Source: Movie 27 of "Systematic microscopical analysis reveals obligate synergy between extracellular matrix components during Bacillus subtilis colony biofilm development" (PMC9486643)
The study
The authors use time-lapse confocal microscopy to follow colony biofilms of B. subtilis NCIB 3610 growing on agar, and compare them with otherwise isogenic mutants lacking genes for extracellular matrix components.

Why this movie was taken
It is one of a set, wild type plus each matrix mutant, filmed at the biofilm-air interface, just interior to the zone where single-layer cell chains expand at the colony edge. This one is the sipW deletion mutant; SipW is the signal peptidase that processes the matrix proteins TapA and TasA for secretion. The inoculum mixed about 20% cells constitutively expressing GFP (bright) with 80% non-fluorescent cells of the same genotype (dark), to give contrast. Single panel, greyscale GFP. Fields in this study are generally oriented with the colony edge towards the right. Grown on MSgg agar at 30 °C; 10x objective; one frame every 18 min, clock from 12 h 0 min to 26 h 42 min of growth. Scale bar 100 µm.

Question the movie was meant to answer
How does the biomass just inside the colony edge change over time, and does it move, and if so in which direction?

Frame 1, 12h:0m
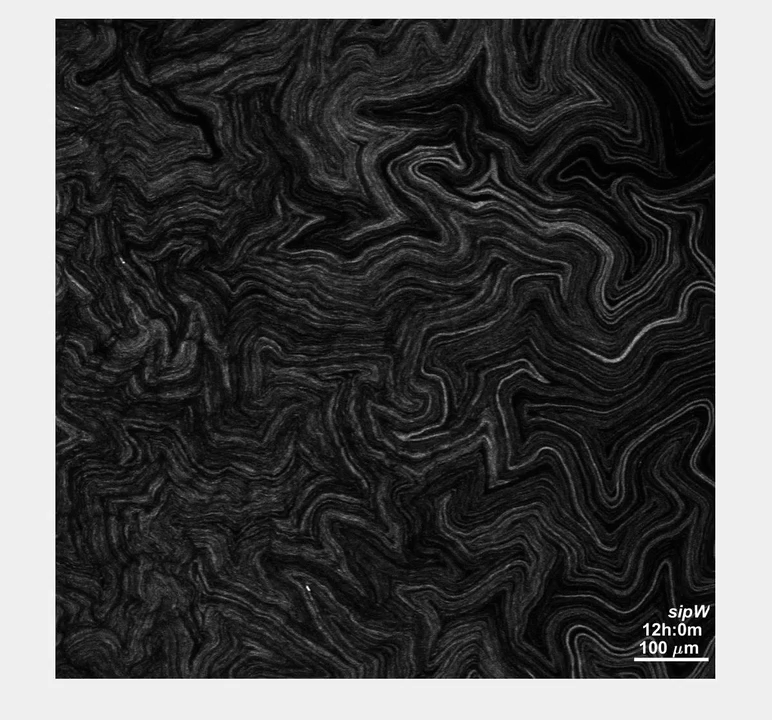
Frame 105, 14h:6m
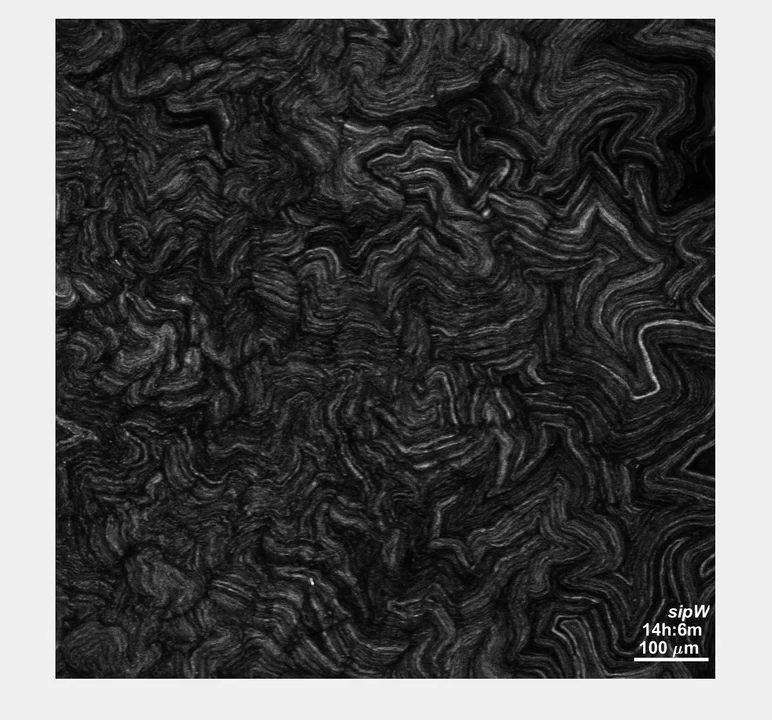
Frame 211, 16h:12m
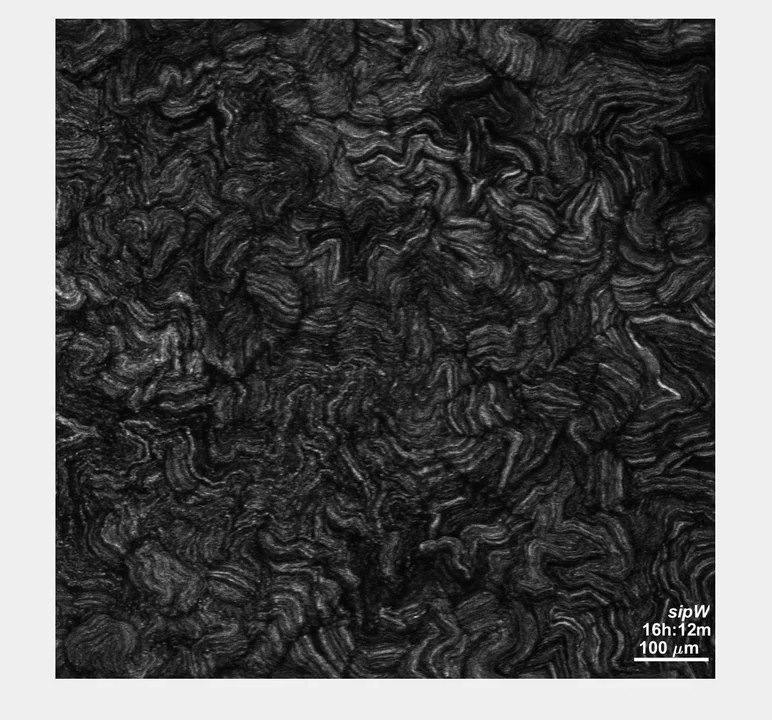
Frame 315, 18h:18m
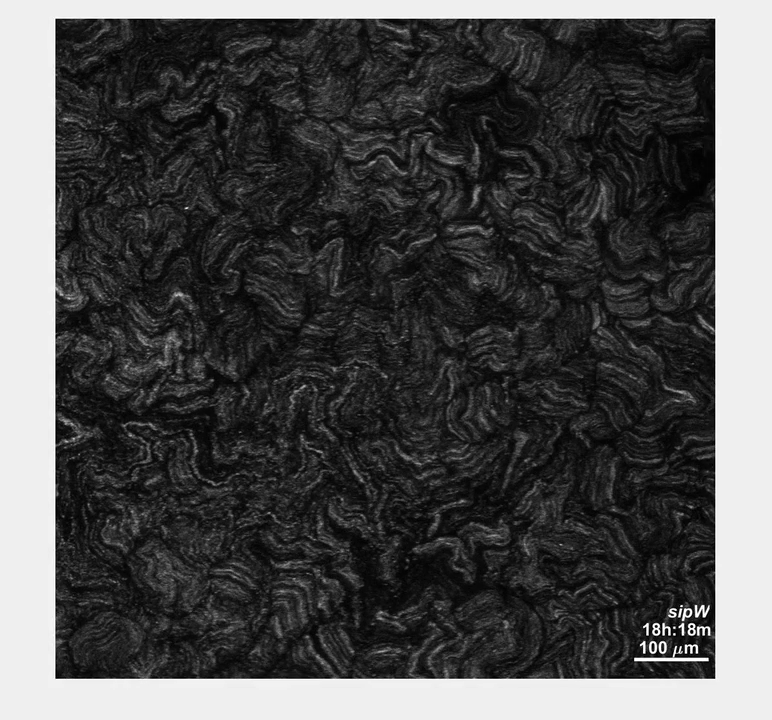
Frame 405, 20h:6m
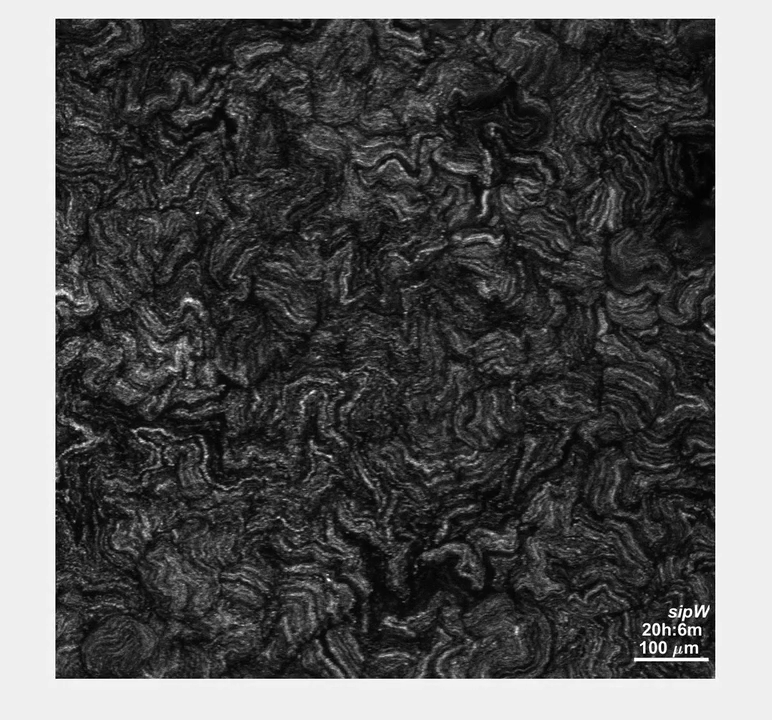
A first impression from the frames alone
Strain along the creep axis reverses: the margin pulls ahead first, then the interior pushes and the layer shortens. Seen: before about 14 h the outermost strands move outward about 24 µm while interior landmarks move 2-4 µm. There is a near standstill until 18h36. From 18h54 to the end, interior hairpins outpace edge-side strands (about 60 versus 45 µm from 20h06), so the layer shortens by up to about 20 µm. Stage drift moves everything equally and cannot produce this difference. Inference: the front becomes a brake while growth or swelling continues behind it, so this zone changes from stretching toward the edge to being squeezed. It happens in a mutant that should lack normal TapA-TasA fibres, so that scaffold is not needed to transmit the push.

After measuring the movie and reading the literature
Growing bacterial layer first stretches, then shortens lengthwise
Just inside the edge of one Bacillus colony lacking a matrix-processing enzyme, the cell layer lengthens by about 3% in two hours, stops, and from about 19 hours slides outward as one sheet while shortening by about 3%, but the movie cannot say whether growth pushes it or the agar beneath it slips or shrinks.

The test that would decide the cause, tracking beads fixed in the agar, cannot be run on this movie. What can be tested holds: in this one sipW movie the layer inside the colony edge reverses its strain, with the first reader's numbers reproduced.

The file has 50 real frames. Dense tracking, checked on synthetic strains, shows three phases. From 12 to 14 h the edge side moves 16-23 um while the interior moves 0-2 um, a mean stretch of 2.9%. It is patchy and dies away. All 5 movies measured start with such a stretch, so local growth of young chains suffices; the margin is not in view and is not shown to pull.

From 14 to 18.6 h the layer nearly stands still; strain passes zero at about 16 h. Then, within one 18-min step, the field starts sliding at about 2.4 px per frame and shortening triples. By the end it has moved about 65 um and shortened 3.2% along x and 0.4% along y. From 20h06, landmarks move 59 um inside and 45 um edge-side. One linear map describes the sheet to about 0.2 um.

A sign reversal occurs in 3 of 4 other movies measured: clear in one tapA movie (-3.6%), weak in another (-1.0%), marginal and late in tasA (-0.3%), absent in bslA. Large sliding accompanies it in 1 of 4.

Drift, magnification and tilt cannot make the strain pattern. Sudden onset and one-body deformation fit slip or shrinkage of agar or sheet. In the sliding tapA movie, jerks carry extra shortening (r = -0.84). Against this, sipW lacks the coupling (-0.13, +0.40), tasA shows some without sliding (-0.68 from 18.9 h), shortening starts before the jump, and in tapA it persists when sliding nearly stops. An interior push therefore remains possible. The sideways jump is only modestly above earlier jitter. The authors mention agar shrinking, but in another mount.

The claim that TapA-TasA fibres are not needed to transmit a push is not established: the push itself is untested, each movie is one chamber, and wild type was not measured.

The paper says mutants showed no coordinated translation; this movie modestly disagrees in the image frame, at about 0.13 um/min. No text or figure examined plots strain. Growth-driven compression and substrate motion under colonies are known.

Verdict: real strain reversal; early half most likely ordinary growth, late half of undecided cause, mechanical movement of sheet or substrate slightly favoured.

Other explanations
1. Interior growth or swelling pushes against a slow front (the reader's view), about 30%. For: outward motion, shortening along the presumed radius, gradual sign change before the jump, shortening that continues without sliding in tapA mmc27 and with little sliding in tapA mmc21. Against: growth should not switch on in 18 min or come in jerks; no brake or front in view; thickness not measurable in projections; Fig. 7C shows no sipW volume gain, though only at 48-72 h.
2. Biofilm-driven gel contraction or deswelling, about 10%. For: inward bead motion under Serratia colonies on gels. Against: net motion here is outward.
3. Stage drift, under 2% for the strain, because translation has no gradient; it could supply much of the 65 um sliding. No matching jump at 18.9 h in the other 4 measured movies, but common runs are not established.
4. Magnification or focus change, under 2%: isotropic, whereas y strain is about 0.13 of x strain.
5. Tilt, under 3%: needs about 15 degrees, or about 230 um of height across the field (calculation).
6. Tracking or display artefact, under 1%.
Remainder: mixtures or unknown.

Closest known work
Nearest outside paper opened: PMC6533293 (passages): chaining B. subtilis on agar; growth against friction causes compression, buckling and multilayers. Same basis for early growth and folding; the passages read give no timed stretch-to-shortening change or sheet-wide uniaxial strain.
PMC9802340 (opened, passages): Serratia on polyacrylamide gels; beads drift inward over hours, attributed to osmotic and poroelastic gel deformation. Same idea that the substrate moves; different species and gel, opposite direction.
PMC9486643 (opened; source): same movies; no strain; denies coordinated translation in mutants.
Left as new: the measured timing and size of the reversal in one sipW movie, with a clear repeat in one tapA movie; not its cause.
PMC9759580, PMC10783106, PMC4613199, PMC4556878: not opened, abstract openings only. Models of non-uniform growth with surface friction in V. cholerae: from memory, searched once and not found, unchecked.

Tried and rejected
Using seemingly isolated cells in dark areas of tapA mmc21 as an agar reference: rejected, because 80% of cells are non-fluorescent. Frame jitter as a sign of a shared stage: correlations between movies -0.28 to 0.37, so runs could not be matched. Dark patches from about 22.5 h: lobes losing signal, not a fixed reference. mmc26 tracking failed with an error and was not repeated. Strain-sliding coupling as a general slip test: weakened, because it is absent in sipW and appears in tasA without sliding. File names do not map cleanly onto movie numbers or view (mmc26 is labelled bslA, mmc21 tapA), so genotype is from the burned-in label and viewing side is uncertain.

